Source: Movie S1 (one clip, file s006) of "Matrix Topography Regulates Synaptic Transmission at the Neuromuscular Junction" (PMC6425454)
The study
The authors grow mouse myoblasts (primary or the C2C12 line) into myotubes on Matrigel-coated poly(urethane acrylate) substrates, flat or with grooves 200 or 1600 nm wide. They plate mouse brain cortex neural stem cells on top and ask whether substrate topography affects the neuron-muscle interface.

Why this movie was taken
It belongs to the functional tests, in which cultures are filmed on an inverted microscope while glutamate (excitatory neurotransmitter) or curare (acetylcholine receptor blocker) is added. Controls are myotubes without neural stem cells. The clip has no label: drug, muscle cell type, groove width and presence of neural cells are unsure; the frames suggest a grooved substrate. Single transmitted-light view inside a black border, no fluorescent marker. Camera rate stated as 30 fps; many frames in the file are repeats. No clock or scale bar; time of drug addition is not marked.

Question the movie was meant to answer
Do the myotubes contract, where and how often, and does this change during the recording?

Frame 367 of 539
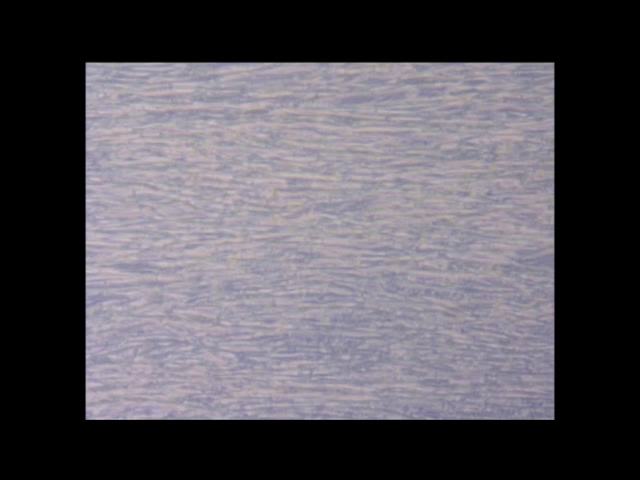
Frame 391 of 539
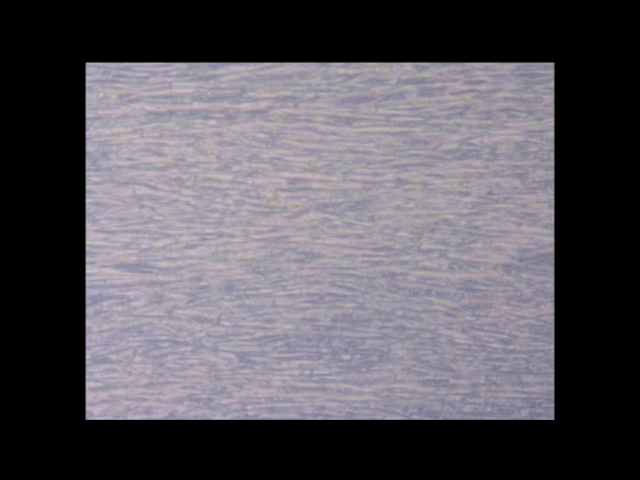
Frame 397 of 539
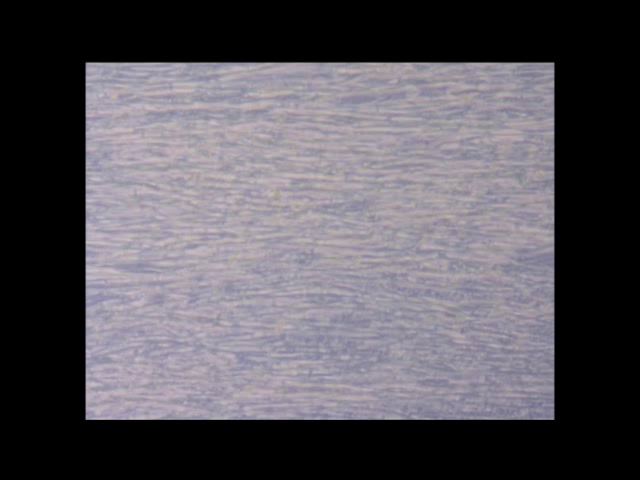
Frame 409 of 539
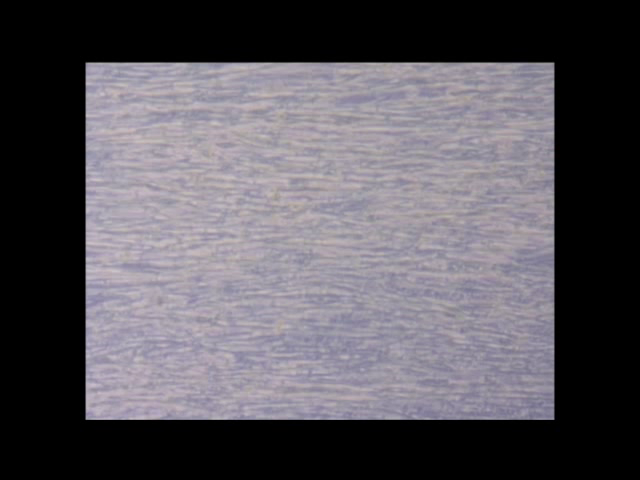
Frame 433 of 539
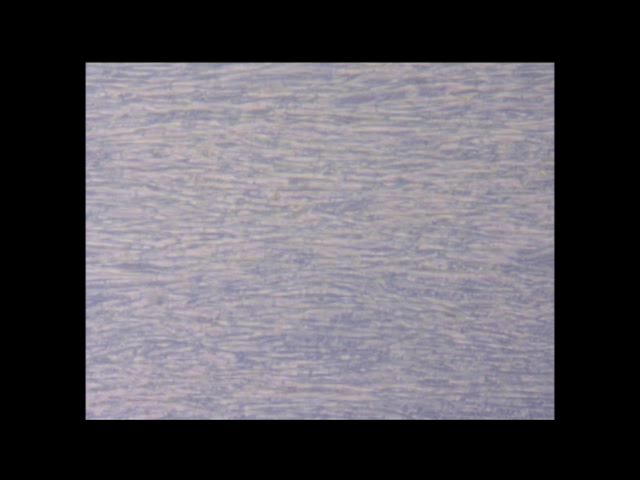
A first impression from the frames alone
Neighbouring parts of one aligned sheet slide in opposite directions. Seen: upper-left fibres are drawn toward the centre while lower fibres slide the other way, toward lower left, giving at least two zones of convergence and shear between them. Inference: shortening sites may be set by separate groups of innervated or more mature fibres, or by weak and strong anchorage. Alignment would then align force without merging the sheet into one mechanical unit. The opposed directions are also the best evidence here for active local pulling rather than a dish shift.

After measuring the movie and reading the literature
Muscle sheet pulls unevenly before falling still
In a film that was probably made to show curare stopping muscle contraction, the sheet of aligned muscle fibres gives one large, uneven and only partly reversed pull, with neighbouring bands sliding in opposite directions, and then falls nearly still.

What cannot be tested comes first. No movie shows vehicle-only addition or prior receptor block, no clip is labelled, and this field was not stained. The cause of the event and the reason for its pattern therefore stay open.

The movement itself is real. In the one event of this clip, upper-left and upper-centre fibres move 2.6-2.8 pixels right while the lower-centre moves 1.5 pixels left. Thirty of 80 tiles move one way and 30 the other, against none before. After removing any whole-field shift, rotation or uniform strain, 0.85 pixel of uneven motion remains against 0.14 before. An imposed shear was recovered, and the colour planes agree. The first reader needs three corrections: the first step is nearly uniform, the lower-left zone is mixed, and about a quarter of the pull returns.

File order, length, the tabulated 12 s and Figure 8C suggest primary myotubes on 200 nm grooves given curare. On that inferred assignment, 4 of 4 curare co-culture clips opened show one opposed event followed by less motion; the one glutamate clip does not. Two jolts, of 7.9 and 3.4 pixels, left the sheet undeformed; in the second, about a second of quiet preceded the deformation. One curare clip has randomly oriented myotubes, so alignment is not needed.

I favour patchy active contraction, at about 70%: strong patches draw in weaker neighbours on a fixed substrate. Several results count against certainty. In the randomly oriented clip, motion is hardly greater along fibres than across them. In s007 only 51 of 80 tiles tracked well, smaller opposed motion came earlier, and the event began before the plotted addition. Liquid drag or peeling stays possible at about 20%. The probable nerve-free control is still, but has different optics.

So 'active local pulling' is supported. That innervation, maturity or anchorage sets the patches is untested, and independent mechanical units are an inference.

The paper counts steps in six regions without direction; its curare plots often have tall bars at the arrow, while the text speaks of switching off. The nearest study I opened, PMC7599749, reports an immediate halt with tubocurarine. What is left as new is the uneven pull before stillness. A direct drug effect is only a lead: a 1983 title reports curare-activated channels in embryonic muscle (not opened), while a structural paper groups tubocurarine with antagonists. Vehicle-only addition would decide.

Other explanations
1. Passive drag or partial peeling by pipetted liquid (about 20%). For: inferred timing; uniform first step; residual displacement; in s005 no clear fibre-axis preference. Against: opposite directions within about 150 px, partial recoil, about 1 s of quiet between jolt and deformation in s005, and two rigid jolts without deformation. A jolt is not the same as flow, so this is not excluded.
2. Stage shift, rotation or defocus (<5%): residual after affine removal 0.85 against 0.14 px.
3. Changed illumination angle shifting an out-of-focus image (about 5%). For: soft image. Against: brightness change <2 grey levels, colour agreement.
4. Compression or repeated-frame artefact (<3%): displacement lasts over 100 frames in all colours.
5. Trigger within the active account, all open: response to touch or flow; a last spontaneous or nerve-driven contraction; vehicle; tubocurarine opening immature receptors. Timing against a strict drug trigger: in s007 the event starts at about frame 78 (2.6 s), before the plotted arrow at about 3.2 s and the tabulated 3 s.

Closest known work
Nearest opened: PMC7599749, human myoblast/rat spinal cord co-culture filmed with tubocurarine: immediate halt, then slow recovery with irregular spasms. Same: nerve-muscle culture, contraction filmed around curare. Differs: contraction frequency only; no initial pull or displacement map in the passages read. Left as new: one opposed, partly persisting pull before stillness in 4 of 4 inferred curare clips.
PMC6425454 (opened): source; same movies, counts only.
PMC3066128 (opened): groups d-tubocurarine structurally with antagonists, which counts against an agonist reading; passages read do not address fetal receptors.
PMC10418694 (opened): reference list only, naming Morris et al. 1983 J Neurosci, 'Single-channel currents activated by curare in cultured embryonic rat muscle', which I did not open.
Not opened (found): PMC6555731, PMC4650824, PMC9738074.

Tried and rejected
Whole-image registration (0.1-0.4 px) misses the event. First tiled correlation failed on a software argument. Stage jolt as sole cause: rejected by s003 and s005. Alignment as necessary: rejected, s005 is randomly oriented. Fibre-axis motion as proof of active shortening: not upheld in s005 (1.75 along, 1.52 across). Persistence as a constant feature: only partly upheld; return slope -0.28 (main), 0.02 (s005), -0.07 (s007), -0.32 (s012), so about a third returns in two clips. Silence beforehand as a constant feature: not upheld; s007 has smaller opposed motion before its event (7 and 6 of 80 tiles). No-NSC control s018: no motion, but 320x240 and different optics; its tracking recovered an imposed +/-0.3 px shear. Strain percentages not attempted: no scale bar, about 5 images/s.

